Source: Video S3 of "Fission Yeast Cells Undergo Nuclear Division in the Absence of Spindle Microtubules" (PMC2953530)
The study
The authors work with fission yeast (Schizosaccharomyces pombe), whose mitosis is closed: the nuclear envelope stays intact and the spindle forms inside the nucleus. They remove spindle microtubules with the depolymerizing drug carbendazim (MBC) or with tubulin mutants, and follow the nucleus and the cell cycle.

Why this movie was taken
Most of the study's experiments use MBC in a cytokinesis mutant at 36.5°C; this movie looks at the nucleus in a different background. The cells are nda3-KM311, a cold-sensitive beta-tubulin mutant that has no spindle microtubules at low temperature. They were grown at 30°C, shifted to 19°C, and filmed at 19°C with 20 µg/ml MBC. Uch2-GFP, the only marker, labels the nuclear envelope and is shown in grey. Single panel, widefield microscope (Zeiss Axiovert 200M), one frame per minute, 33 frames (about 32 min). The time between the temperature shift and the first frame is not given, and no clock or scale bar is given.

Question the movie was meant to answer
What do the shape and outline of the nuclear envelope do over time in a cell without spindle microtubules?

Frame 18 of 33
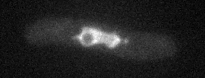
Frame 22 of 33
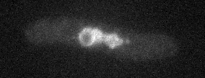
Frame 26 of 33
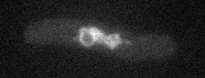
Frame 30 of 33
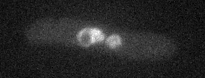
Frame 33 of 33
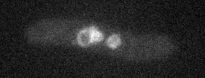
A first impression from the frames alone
The nucleus necks and splits with little extra elongation. Seen: the end-to-end span of the main nuclear bodies, leaving out the thin tips, looks similar around frames 18, 25 and 33, while the neck empties in place. Final gap opening comes mostly from the larger body's facing edge drawing back. Inference: this differs from spindle-driven division, where the poles are pushed far apart, and suits rounding up of two content-filled lobes, chromatin compaction or membrane flow out of the neck more than strong outward pulling.

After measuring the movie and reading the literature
Spindle-less nucleus pinches with little late lengthening
In one yeast cell without spindle microtubules (1 of 1 in this movie), the nucleus pinches into two unequal bodies while its overall length grows only about 5%, but neither of the two other dividing spindle-less cells examined does this, and the source paper already describes pinching without dumbbell elongation.

Fission yeast normally divides its nucleus by lengthening a spindle inside an intact envelope. The first reader noticed that in this spindle-less cell the nucleus seems to neck and split without becoming longer, and inferred rounding or flow rather than pulling. The tests that would decide the cause (3D tracking, many cells, DNA, pole and actin markers) cannot be run on this movie, and 0 of 2 other movies of dividing spindle-less nuclei repeat the pattern.

Seen, in 1 of 1 cell: with thin tips left out, the span was 43.0, 44.5 and 43.0 pixels at frames 18, 25 and 33. A second measure gained about 2 pixels in 40, small but significant (p=0.007). The neck signal fell from 0.73 to 0.30 of the small lobe without the neck moving along the axis. Cell length was steady. Only ratios were used, because each frame was rescaled as the signal bleached. The line-profile approach does see lengthening where it exists: the spindle control went from about 4 to 12 micrometres.

Three findings go against the reader. Lobe centroids separate steadily before the split, 20.3 to 22.5 pixels (p=5e-5), though some of this follows from the neck emptying. The gap does not open mainly from the larger body: both facing edges withdrew about 1.5 pixels, although the neck's light ends mostly in the larger lobe. And the nucleus had lengthened earlier, from 36.7 to 43.1 pixels, then shortened slightly, so separation may have preceded the neck.

The other movies also go against a rule. In Video S2 the span grew from about 39 to 53 pixels and the centroids from 20.6 to 30.6 while the neck narrowed (same trend). In Video S6 the nucleus lengthened by eye and broke into about three. Both differ in strain and temperature. With latrunculin, no fission was seen in sampled frames.

Untested: whether compaction, lipid flow, slow pole movement, a cutting ring or movement out of focus closes this neck.

The source paper makes the main point: no elongation into a dumbbell, ruffling, then pinching (Figure 3E; Figure 7). It discusses membrane redistribution and actin forces, and reports that fission and pole separation need actin. Figure S1, on this mutant, was not available. A vesicle-like model of the yeast nucleus (PMC1993828) makes rounding plausible but does not test it here.

What remains new is a set of lengths from one cell. I score it low.

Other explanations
1. Slow outward separation of pole-chromatin masses (the paper's model, actin-dependent), continuing at low speed. For: centroids gain about 2 px before closure; S2 gains about 10 px while necking; latrunculin blocks fission. Against: outer edges here move only about 1 px each. About 35%; can coexist with rounding. Untested here: no pole marker.
2. Projection/focus: lobes move apart in z or the small lobe tilts, giving an apparently flat span. For: single plane, small-lobe threshold area falls at frames 26-27, frame 26 looks blurred. Against: sharpness index shows no trend (p=0.78), a weak test. About 10%.
3. Cutting by a septum or actomyosin ring: no cytokinesis block is stated for this strain and the neck is near mid-cell (inference); no septum marker. About 5%, untested.
4. Condensin compaction or lipid-driven flow specifically: not distinguishable with Uch2-GFP; sub-cases of the best reading.

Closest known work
Nearest: PMC2953530 (source, opened): same process and same contrast with spindle elongation; left as new are only single-cell lengths, neck and centroid values. PMC2953529 (opened): synopsis, envelope deforms around separated chromosomes. PMC1993828 (opened, passages): vesicle-like S. pombe nucleus with a membrane reservoir; rounding plausible, but it models microtubule-driven shapes. PMC4813296 (opened, passages): poor nuclear elongation causes chromosome re-association with a spindle; here a nucleus divides without one. PMC7814194 (opened, passages): actin cables displace arrested mitotic nuclei, including nda3-1828; displacement, not necking. PMC4728079 (not opened; abstract opening only): Ned1 control of envelope expansion.

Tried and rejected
Automatic neck search over 0-18 px picked the tapered right end before necking, so those pre-18 centroid distances were dropped for a fixed divider. The peak-based facing-edge measure failed after frame 27 and was redone. S1 segmentation picked up the whole cell and extra objects; redone by line profile, where the left edge jumps near 13.5 min, so values are approximate. S3 has no scale, so it stays in pixels. Rejected: 'gap opens mostly from the larger body' (both edges withdraw) and 'spindle-less nuclei in general neck without lengthening' (0 of 2 other movies).

